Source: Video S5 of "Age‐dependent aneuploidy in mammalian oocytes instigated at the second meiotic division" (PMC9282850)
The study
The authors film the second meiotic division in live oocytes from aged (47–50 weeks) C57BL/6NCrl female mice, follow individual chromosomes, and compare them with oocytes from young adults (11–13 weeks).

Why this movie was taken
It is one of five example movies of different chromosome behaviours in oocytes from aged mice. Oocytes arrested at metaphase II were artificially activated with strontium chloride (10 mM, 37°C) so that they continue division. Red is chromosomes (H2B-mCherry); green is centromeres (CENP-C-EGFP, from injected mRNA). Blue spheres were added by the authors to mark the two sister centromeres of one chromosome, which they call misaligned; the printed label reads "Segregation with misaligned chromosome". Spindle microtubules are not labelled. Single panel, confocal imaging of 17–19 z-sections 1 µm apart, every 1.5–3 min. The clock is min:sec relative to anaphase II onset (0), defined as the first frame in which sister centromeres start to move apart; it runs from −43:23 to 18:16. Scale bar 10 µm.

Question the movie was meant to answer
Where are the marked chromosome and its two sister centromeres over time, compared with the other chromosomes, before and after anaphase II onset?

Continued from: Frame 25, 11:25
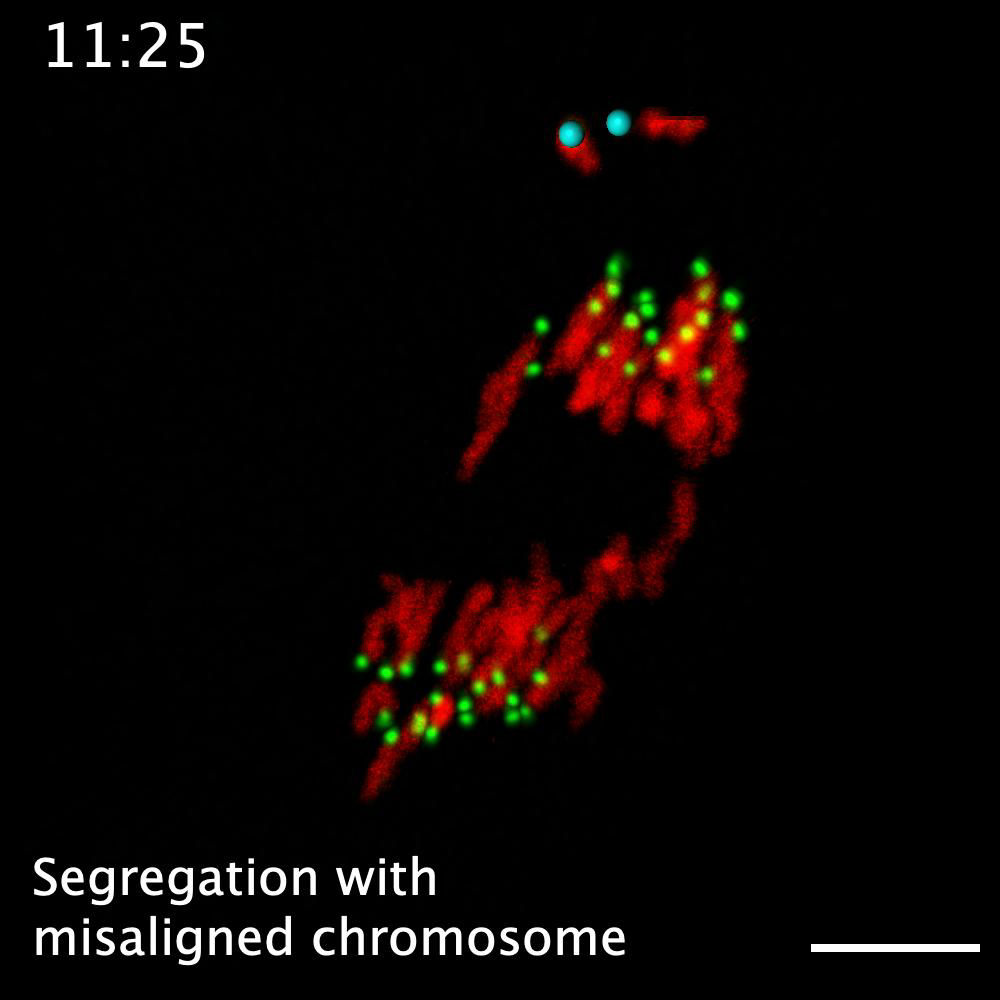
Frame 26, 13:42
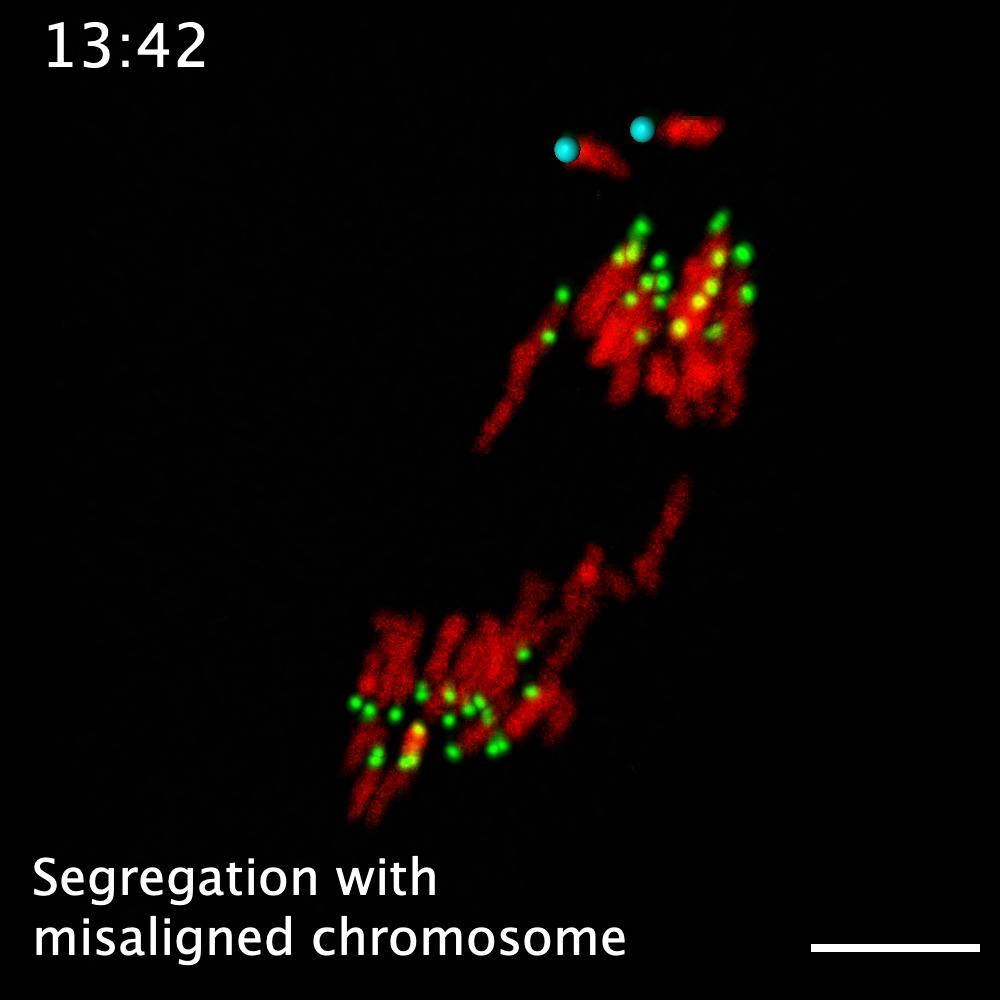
The two loose chromatids keep moving apart, but still not like sisters being pulled to opposite poles. Their centromeres go from about 3 to 4.6 µm apart, mainly because one chromatid shifts sideways with its arms in front and its centromere behind. The other turns so that its centromere now faces away from its sister, yet moves only about 1 µm. With both centromeres pointing the same way, across the spindle axis, drift or pushing on the arms after cohesin loss remains likelier than a coordinated kinetochore pull.

The main sets continue apart at about their previous pace, their centromere bands going from about 25 to 29 µm. Spindle elongation probably contributes. The nearer set's centre comes within about 9 µm of the chromatids, mostly through its own movement, so both are likely to end up on the same side of the division. Arms of the far set still trail toward the midzone, but the gap to the nearer set widens.

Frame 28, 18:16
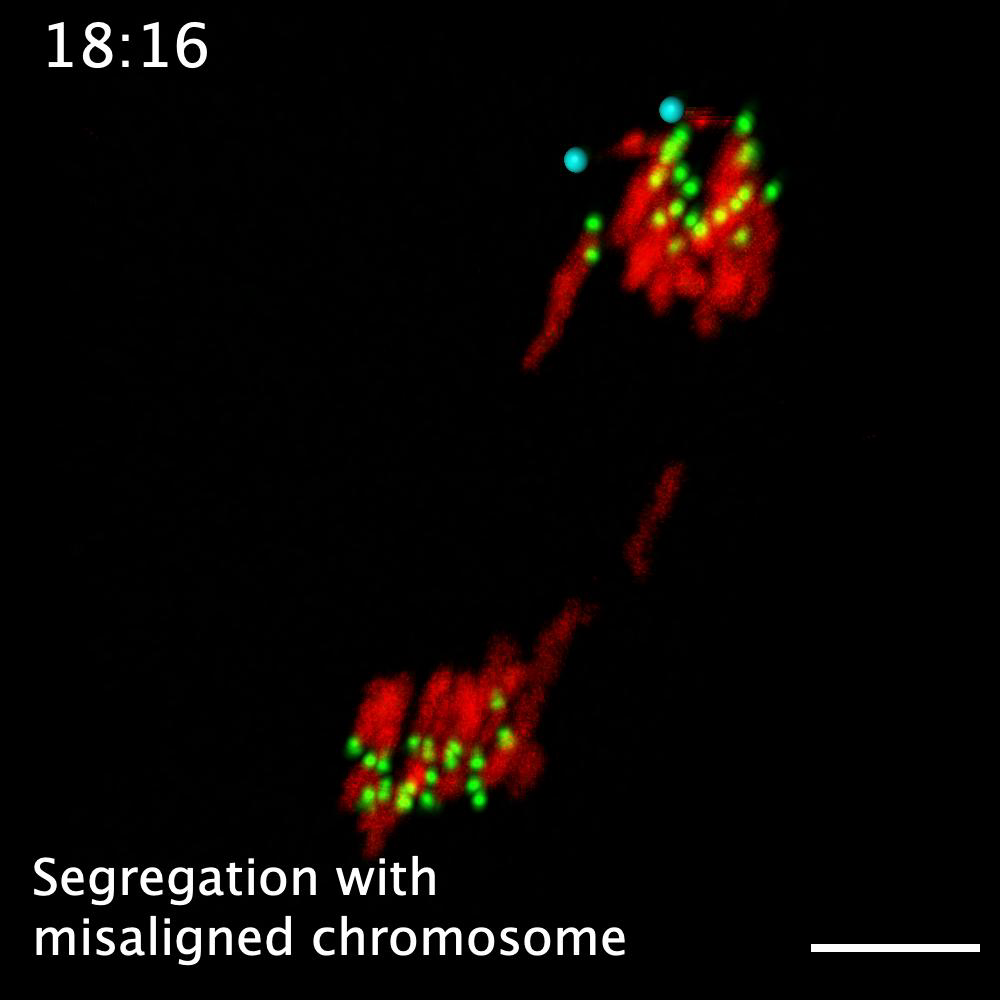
The two chromatids of the misaligned chromosome finish this interval beside the same anaphase set, although they have come apart. Their centromeres go from about 4.6 to 6 and then 6.4 µm apart, so their separation is slowing. The nearer set closes most of the remaining distance, and its poleward edge overlaps their arms in projection. That set shows about 19 other CENP-C spots, and the far set 18–19, as expected if the other 19 chromosomes divided evenly. If both loose chromatids stay, this division product gains a chromatid, 21 instead of 20, and the other has 19. Without a membrane label, the movie cannot show which product is the egg and which the polar body. One of the chromatids is probably cut off by the edge of the recorded volume, so its thinning need not be decondensation.

Centromere bands separate from about 29 to 33 to 37 µm, probably by spindle elongation.

A rod of chromatin without visible CENP-C stays in the midzone while the far set withdraws, and their connection disappears. Because the two sets already account for nearly all expected centromeres, a broken-off arm fits better than a whole lagging chromatid with undetected CENP-C, though a miscount of one or a thin remaining link is possible.

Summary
In metaphase II, cohesin holds sister chromatids together so that opposing spindle pulls can align them. After activation, separase is known to cut that cohesin. In this aged-mouse egg most chromosomes sit in a plate, while one begins 22–23 µm away at −43:23. It comes in to about 16 µm by −36:32, probably pulled by microtubules or carried by flow, and stays there until −25:07, roughly where a spindle pole would lie. It then retreats to about 22 µm before −6:51. Its attachment was therefore probably weak or unstable.

Anaphase starts at 0:00 without it, so its misalignment did not block division. By 2:17 the plate's CENP-C spots form two bands, which lie about 25 µm apart at 11:25 and 37 µm at 18:16. Kinetochore pulling and later spindle elongation are the likely drivers, though microtubules are unlabelled. The marked sisters stay paired until 6:51 and are clearly split by 11:25. Their movements resemble drift or pushing more than poleward segregation, and the nearer chromatid set catches up with both by 18:16.

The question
The movie answers this clearly for projected position and largely for final fate. Before onset, the marked chromosome never joins the plate (−43:23, −25:07), and its sister centromeres stay within about 1.6 µm of each other. At 2:17 it remains about 19 µm from the plate's centre with its centromeres overlapping, while the other sisters are already parting. Its sisters come apart later, reaching about 3 µm at 11:25 and 6.4 µm at 18:16, yet both lie beside the same anaphase set. In the movie's last frames, to 27:24, they draw back to about 3 µm apart and overlap that set's chromatin. With about 19 other centromeres in each set, that product probably holds 21 chromatids and the other 19. The view is projected and lacks a membrane or microtubule label, so depth, attachment, and egg versus polar body remain unresolved.

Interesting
1. The misaligned sisters separate visibly 7–11 min after onset. Their cohesin may be cut late, or cut on time without opposing pulls to reveal it. The second fits other mouse eggs, where an active APC/C separates sister centromeres without spindle tension (PMC8013787). The delay is clear, its cause is not. Imaging a separase sensor with labelled microtubules would distinguish these.

2. A rod of chromatin about 7 µm long, without visible CENP-C, remains in the midzone at 18:16 and is still there, fainter, at 27:24. The two sets already show nearly all expected centromeres, which favours a broken arm over a lagging chromatid with undetected CENP-C. Its presence is fairly certain, its identity is not. Fixing the egg and staining for DNA damage (γH2AX), kinetochores and centromeric DNA would test this.

3. A rod on the flank of the nearer set carries two CENP-C spots, about 2.6 µm apart at 11:25 and 1.8 µm at 18:16. It is probably two chromatids lying side by side: two rods can be made out there at 6:51, and a sister pair that failed to separate should make the sets unequal, about 20 to 18, rather than near 19 each. My confidence is moderate, since overlapping spots limit the count. Tracing its centromeres back through the original z-stacks would test it.

